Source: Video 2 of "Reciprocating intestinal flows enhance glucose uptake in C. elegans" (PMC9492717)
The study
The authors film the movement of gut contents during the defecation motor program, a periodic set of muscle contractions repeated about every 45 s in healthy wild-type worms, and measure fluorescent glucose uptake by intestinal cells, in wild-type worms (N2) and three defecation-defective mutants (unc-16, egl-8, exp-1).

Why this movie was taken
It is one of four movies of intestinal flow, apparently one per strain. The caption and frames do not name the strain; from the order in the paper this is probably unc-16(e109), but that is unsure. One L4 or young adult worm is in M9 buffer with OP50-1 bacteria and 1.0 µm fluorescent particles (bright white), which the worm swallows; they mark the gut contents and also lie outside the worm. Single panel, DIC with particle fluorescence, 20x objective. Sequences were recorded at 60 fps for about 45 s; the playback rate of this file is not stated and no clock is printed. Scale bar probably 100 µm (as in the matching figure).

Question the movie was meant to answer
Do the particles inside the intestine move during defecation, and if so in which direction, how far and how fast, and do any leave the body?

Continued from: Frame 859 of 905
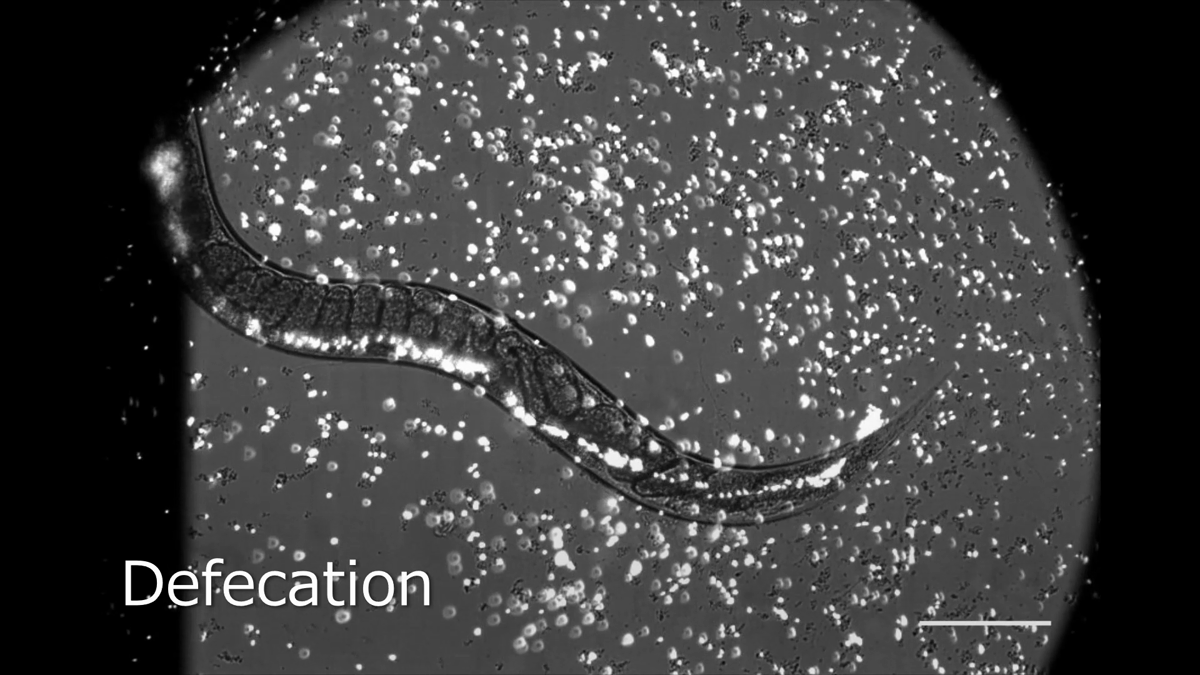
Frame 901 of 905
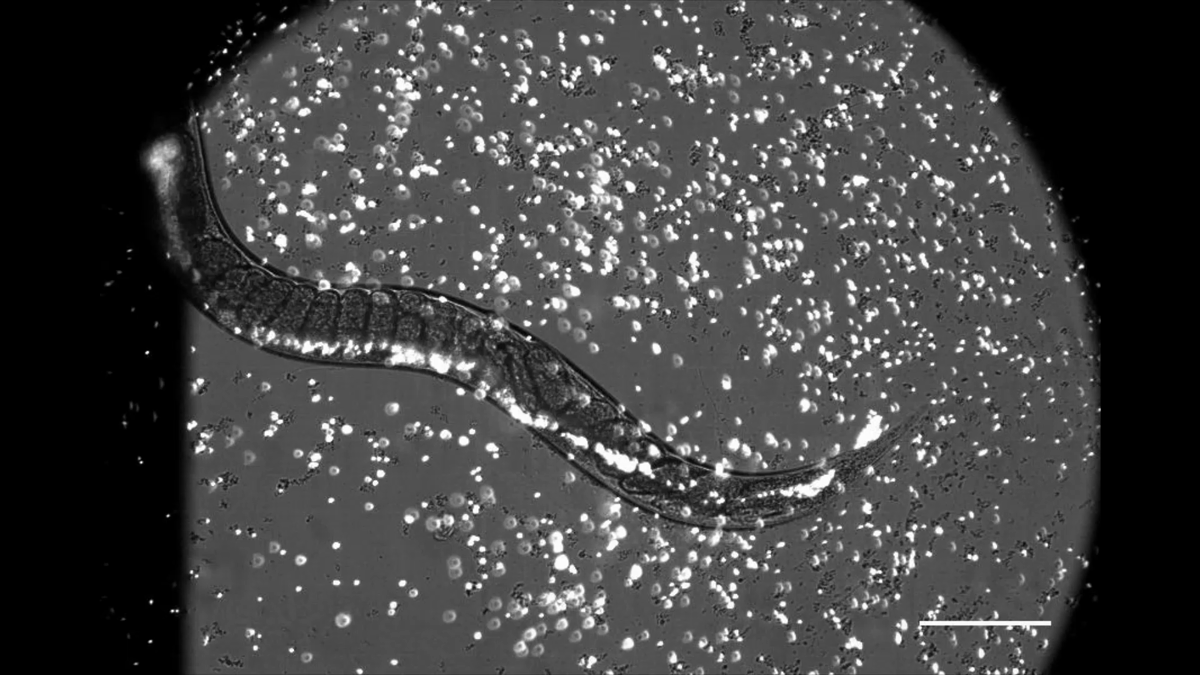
The intestine keeps its remaining load after the partial expulsion, and the worm's own slow forward movement accounts for most of the displacement. The oocytes and hindmost patch shift headward by roughly 6-14 µm past nearly stationary outside particles, and the tail draws in slightly with them.

Within the gut, the dense midbody lump stays beside the same oocytes, while looser contents lag the body and drift slightly tailward. The clump nearest the head moves about 15 µm toward the beads ahead of the lump and closes the gap to them, and the rear string slips about 10-15 µm. This is probably the fading end of the flow that refilled the hindmost gut, with small bending pressures adding to it. The fine bead row leading to the hindmost patch looks fainter, perhaps from focus.

The expelled clump stays beside the tail, and the hindmost patch draws slightly away from it as the worm advances, so the clump is only loosely held. Nothing visibly joins it, consistent with a closed exit. With one visible expulsion, the movie shows that this *unc-16* worm can void some contents, but gives no defecation rhythm.

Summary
The *C. elegans* intestine is an epithelial tube with almost no muscle along most of its length, so body-wall and enteric muscles must move its contents. Here swallowed particles trace that movement in an *unc-16(e109)* worm, probably a young adult. Playback rate is unstated, so times are frame numbers.

By frame 131 the midbody bolus had moved about 100 µm headward, far more than the oocytes beside it, and the hindmost gut had nearly emptied while the posterior body shortened by roughly 20 µm. The flow slowed through frames 145-169, surged again before 283, then stopped by 313. Contents turned tailward from about 325, clearly by 341, and collected near the anus by 445. The flow faded to a trickle and paused around 499-619 while the worm crawled forward. A second tailward flow then carried loose beads 50-70 µm by 733.

Between frames 733 and 833 a gradual headward shift of about 35-40 µm in the rear string preceded one abrupt, partial expulsion, probably by enteric muscle contraction. Contents then rushed tailward into the emptied hindgut and settled. The anterior bolus kept its place in the body for as long as it stayed well in view.

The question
The particles do move, in both directions. Frames 1-131 show retrograde flow of about 100 µm, with more by 283. Frames 325-445 show anterograde flow: about 40 µm in the strings, and 90-100 µm for a packet shed into the hindmost gut. It resumes before 733 and is fastest after the expulsion, when leading particles cover about 130 µm. Some particles leave the body: a clump exits near frame 800 and is still beside the tail at 901, while most of the load stays inside.

The movie therefore answers direction and exit clearly, and distance approximately, because the worm moves, bends and changes focus. It doesn't answer speed, since the playback rate is unknown. A single expulsion gives no rhythm, and this movie contains no wild-type worm for comparison.

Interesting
First, the large retrograde flow ended without expulsion although the posterior body shortened, whereas a smaller headward shift with little shortening preceded the expulsion. This isn't peculiar to the mutant: the study's wild-type movie also shows the hindgut clearing headward with no visible expulsion, then refilling, and voiding much later. Perhaps headward clearing and expulsion depend on separate muscle steps, or crawling drives some of the flow. I am fairly sure of the sequence, unsure of the cause. Imaging calcium in the intestine and DVB alongside the particles would help separate these.

Second, loose particles repeatedly travelled farther than packed clumps (frames 155, 341, 445, 733). Flow may sort the contents, so dissolved nutrients could mix farther than bacteria. I am fairly sure of the pattern, though focus changes complicate it. Feeding dissolved dye with particles of several sizes would test it.

Third, the anterior bolus stayed put while contents behind it moved both ways. The anterior gut may be a sheltered reservoir, perhaps because oocytes narrow the lumen behind it, or the particles may simply be stuck together. I am sure of the retention while it was in view, but the cause is a guess. Germline-less worms, and fewer particles in the food, would test these ideas.

